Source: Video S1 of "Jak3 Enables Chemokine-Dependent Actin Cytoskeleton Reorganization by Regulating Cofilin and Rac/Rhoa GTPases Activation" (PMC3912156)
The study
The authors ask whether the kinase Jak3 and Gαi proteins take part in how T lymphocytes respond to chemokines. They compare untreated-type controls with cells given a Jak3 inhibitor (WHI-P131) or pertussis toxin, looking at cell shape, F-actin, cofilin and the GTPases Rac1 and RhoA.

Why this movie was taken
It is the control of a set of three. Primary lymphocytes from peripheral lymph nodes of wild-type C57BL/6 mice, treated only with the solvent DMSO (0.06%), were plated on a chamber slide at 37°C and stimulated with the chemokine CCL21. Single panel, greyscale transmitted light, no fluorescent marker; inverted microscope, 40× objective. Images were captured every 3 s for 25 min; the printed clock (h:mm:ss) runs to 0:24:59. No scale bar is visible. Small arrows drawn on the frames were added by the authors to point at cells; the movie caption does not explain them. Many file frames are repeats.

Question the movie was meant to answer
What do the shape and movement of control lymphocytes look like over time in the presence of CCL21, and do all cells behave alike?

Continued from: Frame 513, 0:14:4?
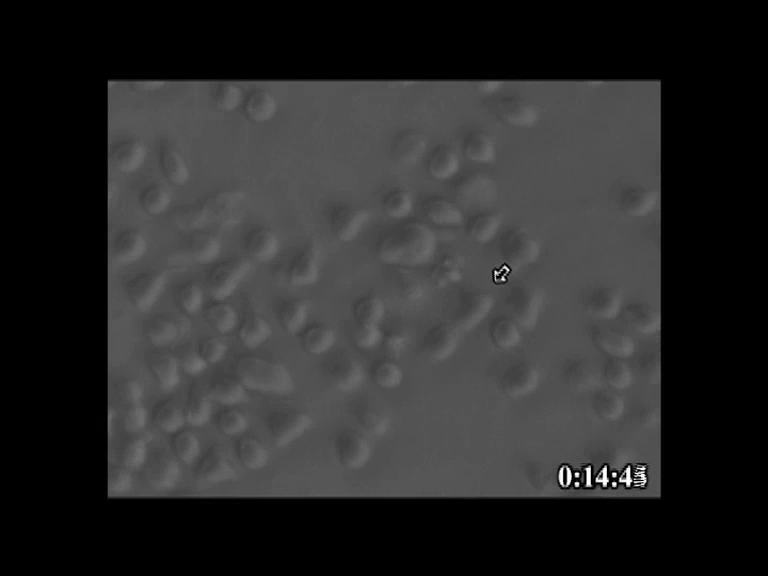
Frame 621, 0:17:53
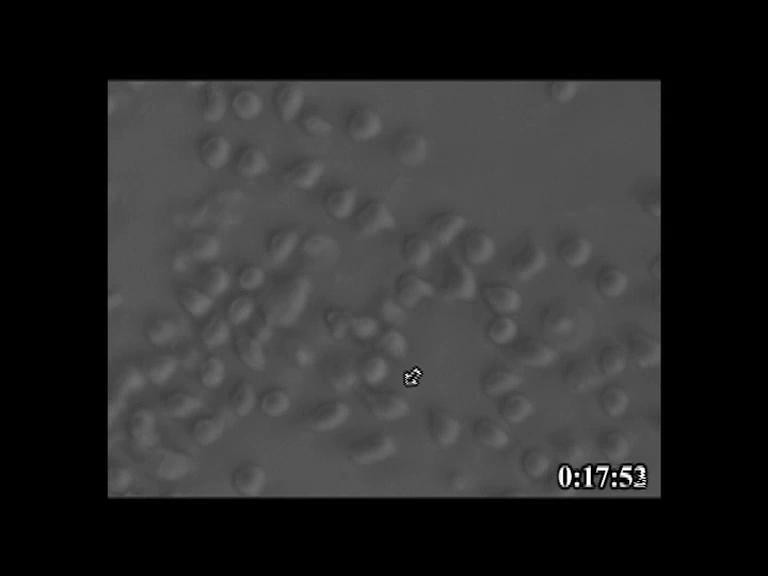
Lymphocyte adhesion now proves as changeable as polarity. The arrowed cell first covers about half a diameter every 30 s, slower than loose round cells, while passing from rod to compact oval and back to a long rod. In the last minute it shortens and speeds up, but still lags the loose cells at about two thirds to three quarters of their speed, so its integrin grip has probably loosened without being lost. The very large body does let go: after holding for about 90 s it travels with the flow, then slows and elongates obliquely. Its earlier attachment was therefore temporary, and its identity remains unclear.

The large central cell, if the same one throughout, stretches into a broad and then narrow rod, becomes three-cornered and ends broad, probably through alternating Rac-driven extension and RhoA-driven contraction. Its net path follows the drift, so crawling and flow cannot be separated.

In contrast, two small round cells, one near the arrowed cell's final position and one to its right, stay within about half a diameter for three minutes without lasting elongation. The one to the right has now kept its place for over ten minutes. Shared CCL21 exposure still gives unequal responses, though cell type may contribute.

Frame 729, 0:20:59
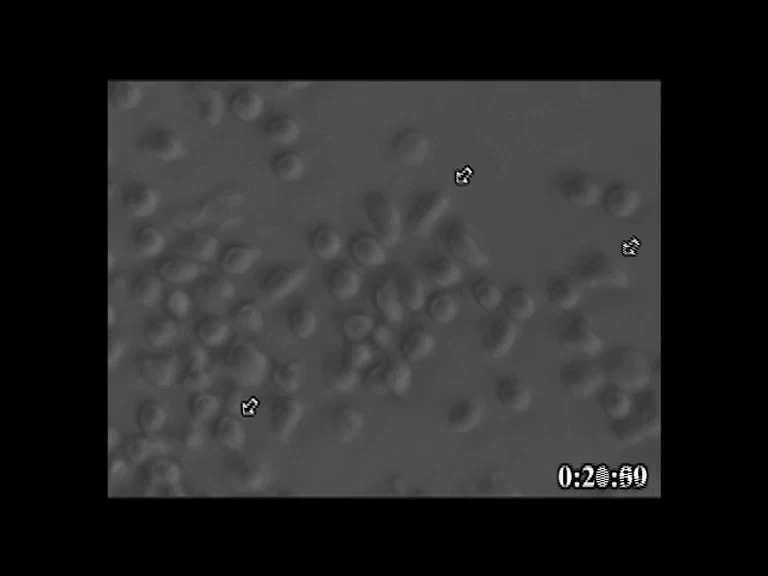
The arrowed lymphocyte couples polarity and slowing again. It first travels more than a diameter every 30 s, then stretches into a long wedge and slows to about half that while loose cells keep moving. Renewed integrin grip, Rac-driven extension and RhoA-held sides probably act together.

Between 0:20:52 and 0:20:56 every cell jumps by a diameter or more and many change shape, so the recording was interrupted again, probably for about half a minute. After it the arrowed cell is a more compact body, but its shortening and apparent speeding up were not seen.

Among the cells entering from the right, many are now rods or wedges. The newly arrowed upper one alternates between rod and oval for about 90 s while moving as fast as round cells, showing polarity without firm grip. A neighbour carries a long trailing point, possibly a uropod, only after the gap. A round cell right of the cluster, anchored for about sixteen minutes, also reappears as a rod in the same place, so a long-held cell may still polarise.

The large central cell rounds up, then stays broad, advancing two to three diameters with the drift. A compact cell to its right shifts about one diameter in 90 s without lasting elongation, so responses remain unequal.

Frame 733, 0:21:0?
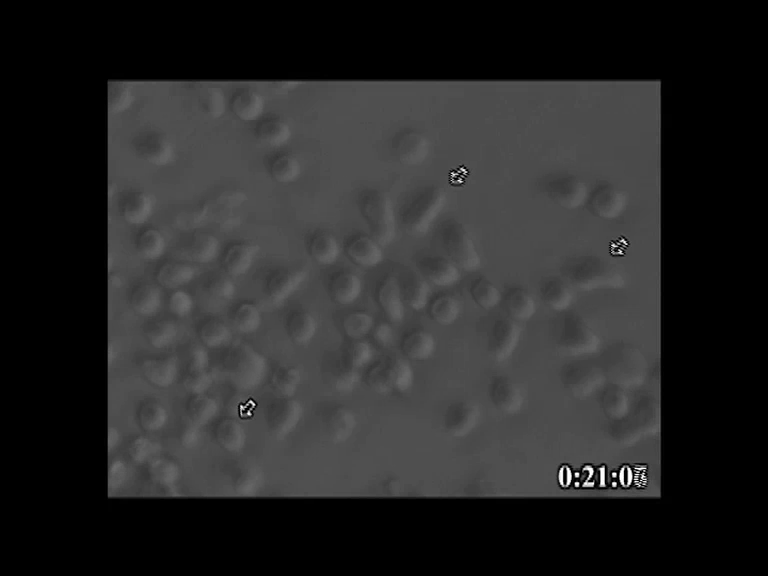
Over these few seconds the lymphocytes mainly keep their states, and the uneven movement shows attachment rather than crawling. Two round cells at the upper right drift together by about 0.3 diameter, while much of the central group barely moves. The lower-left arrowed cell and its nearest neighbours also almost stop, which suits cells with some grip rather than cells carried freely. The long-anchored cell right of the cluster stays a rod, so its elongation in place is not a momentary tilt.

Small shape changes continue among the cells at the right. The cell with the long trailing point hardly shifts, but its point swings closer to the body, mostly in the first four seconds. Its rear is therefore not pinned there; RhoA-driven contraction could retract it, although rolling could do the same. A wedge below the right-hand arrow becomes more clearly three-cornered: its trailing corner nearly holds while its lower edge lengthens along the drift. Rac-driven spreading or stretching by flow could explain that. Both arrowed elongated cells keep their shape as they shift slightly, again showing durable polarity.

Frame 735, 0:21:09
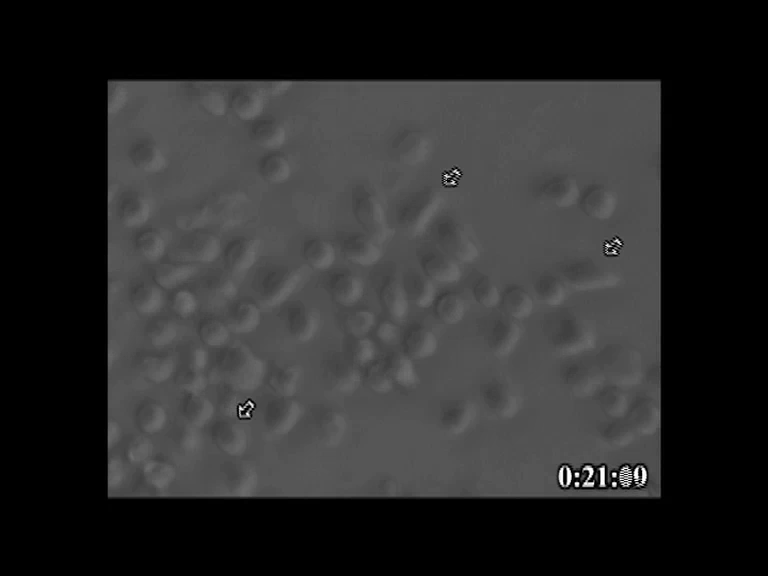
The lymphocytes again mostly keep their states in these few seconds. The loose round pair at the upper right drifts by about a quarter of a diameter, while several round cells in the central group scarcely shift, which fits attachment, presumably through integrins. The right-hand arrowed rod keeps its length as it moves slightly less than that pair, so its polarity survives even while it is being carried.

The three-cornered wedge below that rod keeps its corners as it shifts a little with the drift, so the nearly fixed corner I described was not a lasting anchor. A shape that travels unchanged is more probably held by the cell's own cortex than pulled out by flow on a fixed adhesion.

Shape remains labile elsewhere. In the left-hand group, an oval cell narrows into a wedge with little net travel. Rac-driven extension with RhoA-held sides could do this in place, although overall contrast also changes, so the new outline needs to persist.

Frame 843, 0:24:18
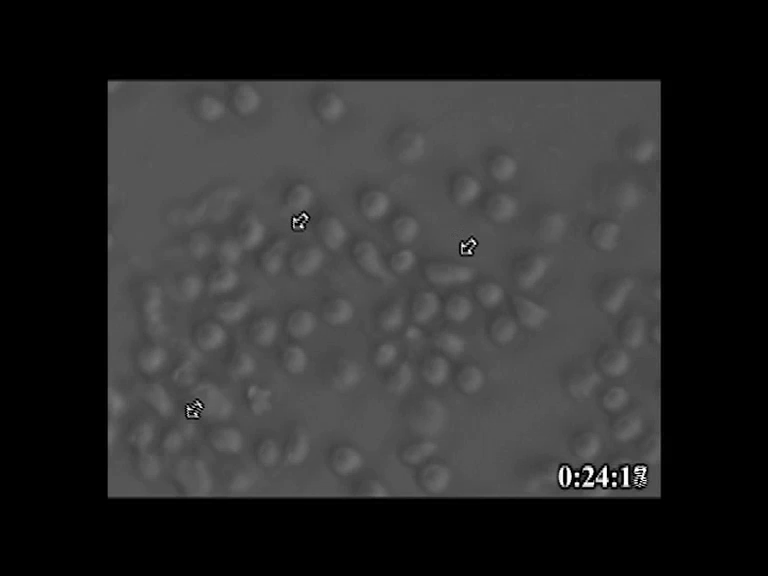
The elongated lymphocytes now lag clearly behind the loose round ones, so polarity here probably comes with partial, intermittent grip. The upper and right-hand arrowed cells each travel about five diameters in three minutes, while a loose round pair covers between seven and eight. My picture of these rods being carried with little grip therefore needs softening. The right-hand cell briefly becomes three-cornered but returns to a rod; the upper one narrows to a tapered form, then shortens to an oval. Slower drift in the last minute explains part of their slowing.

The long-anchored rod right of the cluster rounds up again within about 20 s, without having advanced, so polarity can come and go in a cell that never leaves its place. Below the right-hand arrow, another rod almost stops, then broadens into a triangle within about 30 s, probably through Rac-driven spreading on integrin adhesions.

In the central group, a cell turns from three-cornered to oval and shifts over one diameter against the drift in about 90 s, a plausible crawling speed. Two compact neighbours shift similarly, so a local eddy or mutual pulling remains possible. Many cells still stay round, confirming unequal responses.

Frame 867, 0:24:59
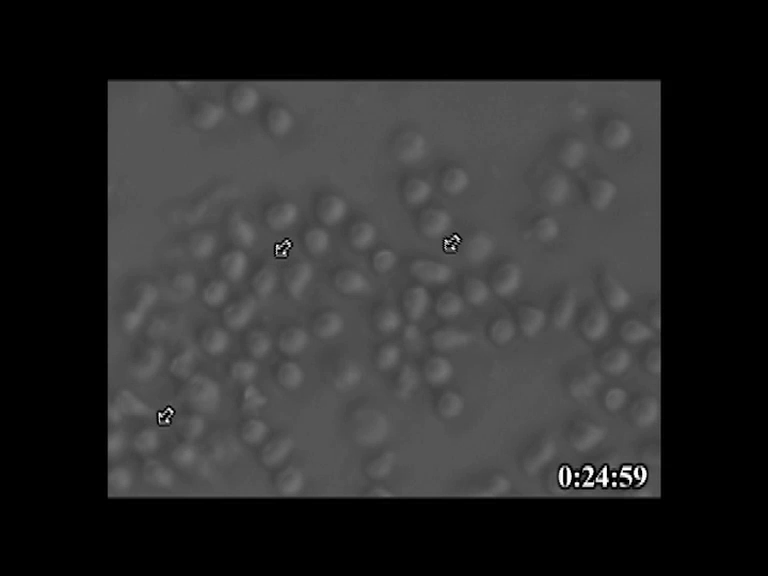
The lymphocytes finish as a mixed population, still remaking their polarity. The right-hand arrowed rod shortens and advances only about two thirds of a diameter in 40 s, while loose round cells drift nearly two, again fitting partial grip. The triangular cell below stays in place but pulls in its long corner within about 20 s, so the spreading I described was short-lived. The rod above it rounds up, probably through RhoA-driven contraction and cofilin-driven actin turnover.

The opposite change occurs too: in the central cluster an oval cell draws out a tapered point without advancing, and one at the far right grows a thin tail in the last 15 s or so. Another rod there drifts as fast as the round cells, so polarity does not always bring grip.

Several round cells meanwhile hold still. In this control, then, CCL21-exposed lymphocytes commonly change shape, attach intermittently and seldom crawl unambiguously, and they do not behave alike.

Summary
CCL21 acts on CCR7. From other work, CCR7 signals through Gαi to Rac1, RhoA, cofilin and integrins, turning a round lymphocyte into a gripping, front-and-rear cell. None of these molecules is visible here. At the start most cells were round, and many drifted together with dead-cell fragments, roughly two diameters per minute, so flow carried them. Until about 0:03:10 shape changes were few; the arrowed cell turned angular and lagged the drift. By 0:04:52 it and a subset near the central cluster formed wedges and rods, and by 0:05:33 polarity had appeared among cells farther right. From 0:06 to 0:18 lymphocytes cycled between round, rod, wedge and three-cornered forms, gripping and loosening. By 0:24:18 arrowed elongated cells lagged behind loose round ones, suggesting partial grip. At 0:24:59 some cells were drawing out points or tails while others rounded up, and many were still round. All cells jump at about 0:10:30 and 0:20:54, so the recording was interrupted there and changes across those moments were not watched.

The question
The movie answers this partly. It answers clearly that control lymphocytes do not behave alike: rods and wedges lie beside round cells at 0:06:25, 0:17:53 and 0:24:59, whereas nearly all were round at the start. Shape change is common, repeated and reversible. Movement is answered less well, because shared drift hides self-driven travel. The best crawling candidates are near the central cluster between 0:03:10 and 0:04:52, the large cell before 0:14:4?, and a cell moving against the drift before 0:24:18, though overlap, flow or an eddy could explain them. In the companion movie with pertussis toxin, cells also drift together but stay nearly all round in the frames compared, which fits shape change needing Gαi and drift not. Without an unstimulated control, this movie cannot prove that CCL21 caused the changes.

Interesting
1. Grip and polarity separate. One round cell held its place for about sixteen minutes, while some rods drift almost freely (0:05:33, 0:19 to 0:20:52). Naive human T cells likewise polarise in CCL21 without adhering, and adhere to ICAM-1 only intermittently (PMC10562802). A round pair also holds still for the whole pertussis toxin movie, so some holding may not need Gαi at all. I am fairly confident of the pattern, but not of the cause. Test: apply controlled flow with LFA-1 blockade and image F-actin.

2. A slowly moving cell redraws its shape and axis. The large cell passed without interruption from wedge to rod, round, crescent, three-cornered and rod between 0:11:37 and 0:14:4?; an earlier switch of axis fell in the gap at 0:10:30. Without a known gradient, competing fronts may replace one another. I am moderately confident, since overlap and tilting complicate its outline. Test: use Rac and RhoA activity sensors in uniform versus graded CCL21.

3. Neighbours respond unequally, and clear polarity takes several minutes to appear. B cells, CCR7 level, activation history or settling time could explain this. The inequality is clear, but the delay is less certain because the time of CCL21 addition relative to the clock is unknown. Test: label T cells, B cells and CCR7, then add CCL21 to settled cells on camera, with an unstimulated control.

